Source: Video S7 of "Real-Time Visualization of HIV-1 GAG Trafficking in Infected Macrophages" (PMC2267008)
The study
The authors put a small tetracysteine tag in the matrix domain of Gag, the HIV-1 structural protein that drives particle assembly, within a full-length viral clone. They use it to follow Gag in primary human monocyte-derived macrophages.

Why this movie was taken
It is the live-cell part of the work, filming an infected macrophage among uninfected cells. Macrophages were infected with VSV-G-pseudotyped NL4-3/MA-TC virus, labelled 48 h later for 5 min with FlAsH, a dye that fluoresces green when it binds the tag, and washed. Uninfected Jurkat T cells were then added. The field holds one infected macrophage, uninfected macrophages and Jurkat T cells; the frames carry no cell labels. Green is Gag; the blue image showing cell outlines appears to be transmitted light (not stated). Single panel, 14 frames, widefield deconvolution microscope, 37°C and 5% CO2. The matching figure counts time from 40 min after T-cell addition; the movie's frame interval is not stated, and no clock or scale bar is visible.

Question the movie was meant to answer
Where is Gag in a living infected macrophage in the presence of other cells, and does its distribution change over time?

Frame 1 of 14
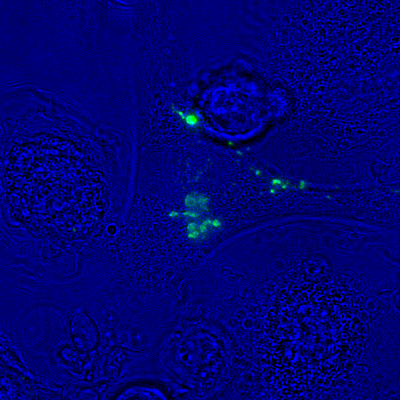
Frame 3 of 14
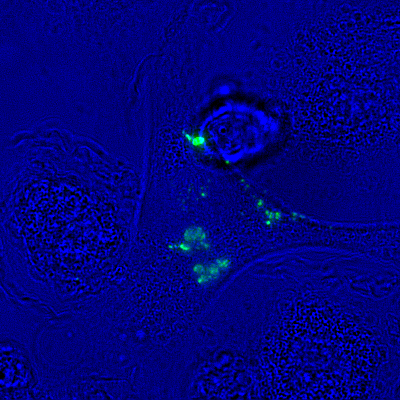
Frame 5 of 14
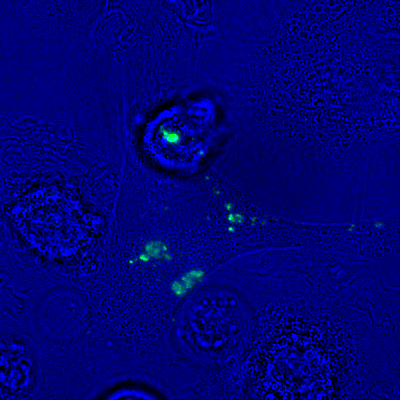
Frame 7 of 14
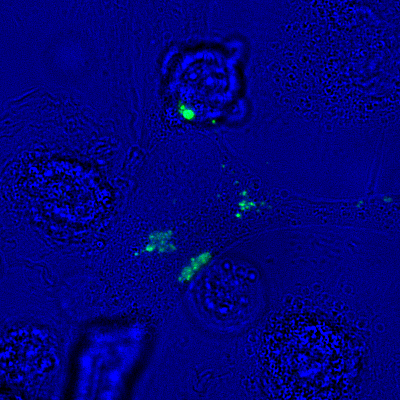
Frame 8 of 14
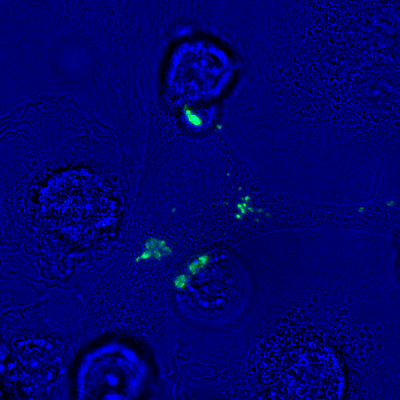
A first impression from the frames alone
The trail keeps its own direction while the T cell circles the pool, so the T cell probably does not pull it out. The frames show the trail leaving the same outer side of the pool in every frame where it is clear (1-11). The T cell meanwhile moves from the opposite side of the pool (1-3), over it (5), to its outer side (8-10), and finally to the trail side (11). By eye the trail turns only about 20 degrees, in the same sense as the rest of the infected cell's Gag turns about the pool and opposite to the T cell's main swing through frame 11. A strand stretched by the T cell should point at the T cell, but here the two align only when the T cell happens to reach that side. This weakens the pulled-strand reading of frames 8 and 11. Inference: pool and trail are one polarised macrophage structure, such as a fold, ruffle or tubular surface-connected compartment, that exists independently of T-cell traction. Its loss by frame 13 could be absorption into the pool.

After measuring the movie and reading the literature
Gag tail does not point at T cell
In one HIV-infected macrophage, a short tail of viral Gag kept to one side of its bright spot while a T cell moved around that spot, so the T cell was not holding the tail as a taut strand, although a slow pull remains possible.

A Jurkat T cell sits on the tip of an infected macrophage's arm, against the brightest Gag pool in the field. A short beaded trail leaves the pool. The claim was that the trail keeps its own direction while the T cell goes around, and so is probably not pulled out by it. Everything here is 1 trail in 1 cell, without a membrane label, at about 5-min spacing. Which cell owns the trail, and what turns it, cannot be tested.

The observation holds. Gag extends from the pool on one side in 12 of 14 frames and is gone in the last 2. Over frames 1-11 the T cell covers 126° around the pool and the trail 33°. Of 11 usable frames the trail points more than 90° away from the T cell in 4 and within 30° of it in 1. In those 4 early frames its tip lies outside the T-cell outline. A strand aimed at the T cell would give a slope near 0.9 in our test; the trail gives about -0.26. A taut strand held by the T cell is excluded at this sampling.

Independence from traction is not secured. The trail begins counter-clockwise of the T cell, so a pull would turn it clockwise, and it turns clockwise. Twenty-five degrees of that turn come in frames 4-7, as the T cell crosses the pool, while the cell's Gag chain turns 9° and its main Gag clusters 6°. The macrophage arm therefore does not account for most of the turn. Trail angle does follow the chain beyond a shared time trend (partial r = 0.68, p = 0.02), but not the main clusters (0.02, p = 0.95), and a slow turn toward the T cell fits as well as the chain does. In frames 5-12 the tip is under or over the T cell in projection, so contact is possible. A fibre left by the T cell before filming is also open, as is pulling on the whole arm.

The paper's Fig. 9A shows frames 4-14 with the trail visible but not described, and omits frames 1-3. The other movies opened are fixed stacks and cannot test motion. Electron microscopy by an overlapping group found virion-filled tubes up to about 5 µm long leaving macrophage compartments, an ordinary candidate; a fold or ruffle fits as well. Such compartments were stable over about an hour in live work.

What remains is a sound, small negative: the T cell does not hold this trail as a taut strand. Why it vanishes is open, because the pool is saturated and defocus is not excluded.

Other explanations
1. Taut strand aimed at the T cell: against in 4 of 11 frames (>90° off), aligned within 30° in 1 of 11; about 3%.
2. Slow drag or push by the T cell: about 27%. For: the trail starts counter-clockwise of the T cell, so traction turns it clockwise, as seen; 25° of the turn comes while the T cell crosses the pool; a slow-turning model fits as well as the chain model (squared error 190-204 versus 201; no turning 290; constant drift 239). Against: direction of turn matches 6 of 11 steps, chain 8 of 11; leave-one-out error of a T-bearing model 8.3° versus time alone 7.0° and chain 5.5°. That the trail turns opposite to the T-cell swing does not exclude it.
3. Retraction fibre or viral material left by the T cell before frame 1: about 12%. It would point away from a departed cell, as in frames 1-4. Untestable without a membrane label.
4. Focus or processing artefact: about 3% for the trail's existence (beaded, one side, 12 of 14 frames); its disappearance could partly be defocus or dimming.
Separate: pulling on the whole arm is not excluded; the pool moves from 98 to 145 px from the main Gag clusters.

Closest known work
Nearest, opened (passages): PMC2743285 (shares authors and viral clone family): electron microscopy of infected macrophages, tubes 150-200 nm wide and up to about 5 µm long holding chains of virions, projecting from virus compartments, some reaching the surface. Same: beaded, few-µm projection from a Gag-rich compartment. Left as new: only the time course of its direction beside a moving T cell, in 1 cell, if it is such a tube.
PMC3751737 (passages): live, usually 1 h, plasma-membrane-connected compartments in uninfected macrophages; stable but dynamic, fine connections. No Gag or T cell.
PMC3726685 (passages): live Gag compartments, fusion, transient surface connections. No orientation against a moving T cell.
PMC2267008 (source): same cells, trail not described.
PMC2965768 (abstract only): Gag at uropods of infected T cells.

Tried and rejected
Main Gag clusters as a second arm reference: came out against arm coupling (partial r = 0.02, p = 0.95). Nearest punctum beside the pool: weak (r = -0.37), wrong spots picked in frames 1 and 14. Pool elongation versus T alignment: none (rho = -0.15, p = 0.67), core saturated. Template registration of fixed neighbours: windows disagreed, so no drift-corrected displacement is claimed and a rotation of the field was judged only by eye. Absorption of the trail into the pool: core sum 24,381, 26,450, 25,743 in frames 11-13; saturation makes this uninformative. Automatic T-cell masks merged neighbours in frame 3; centres were set by hand.

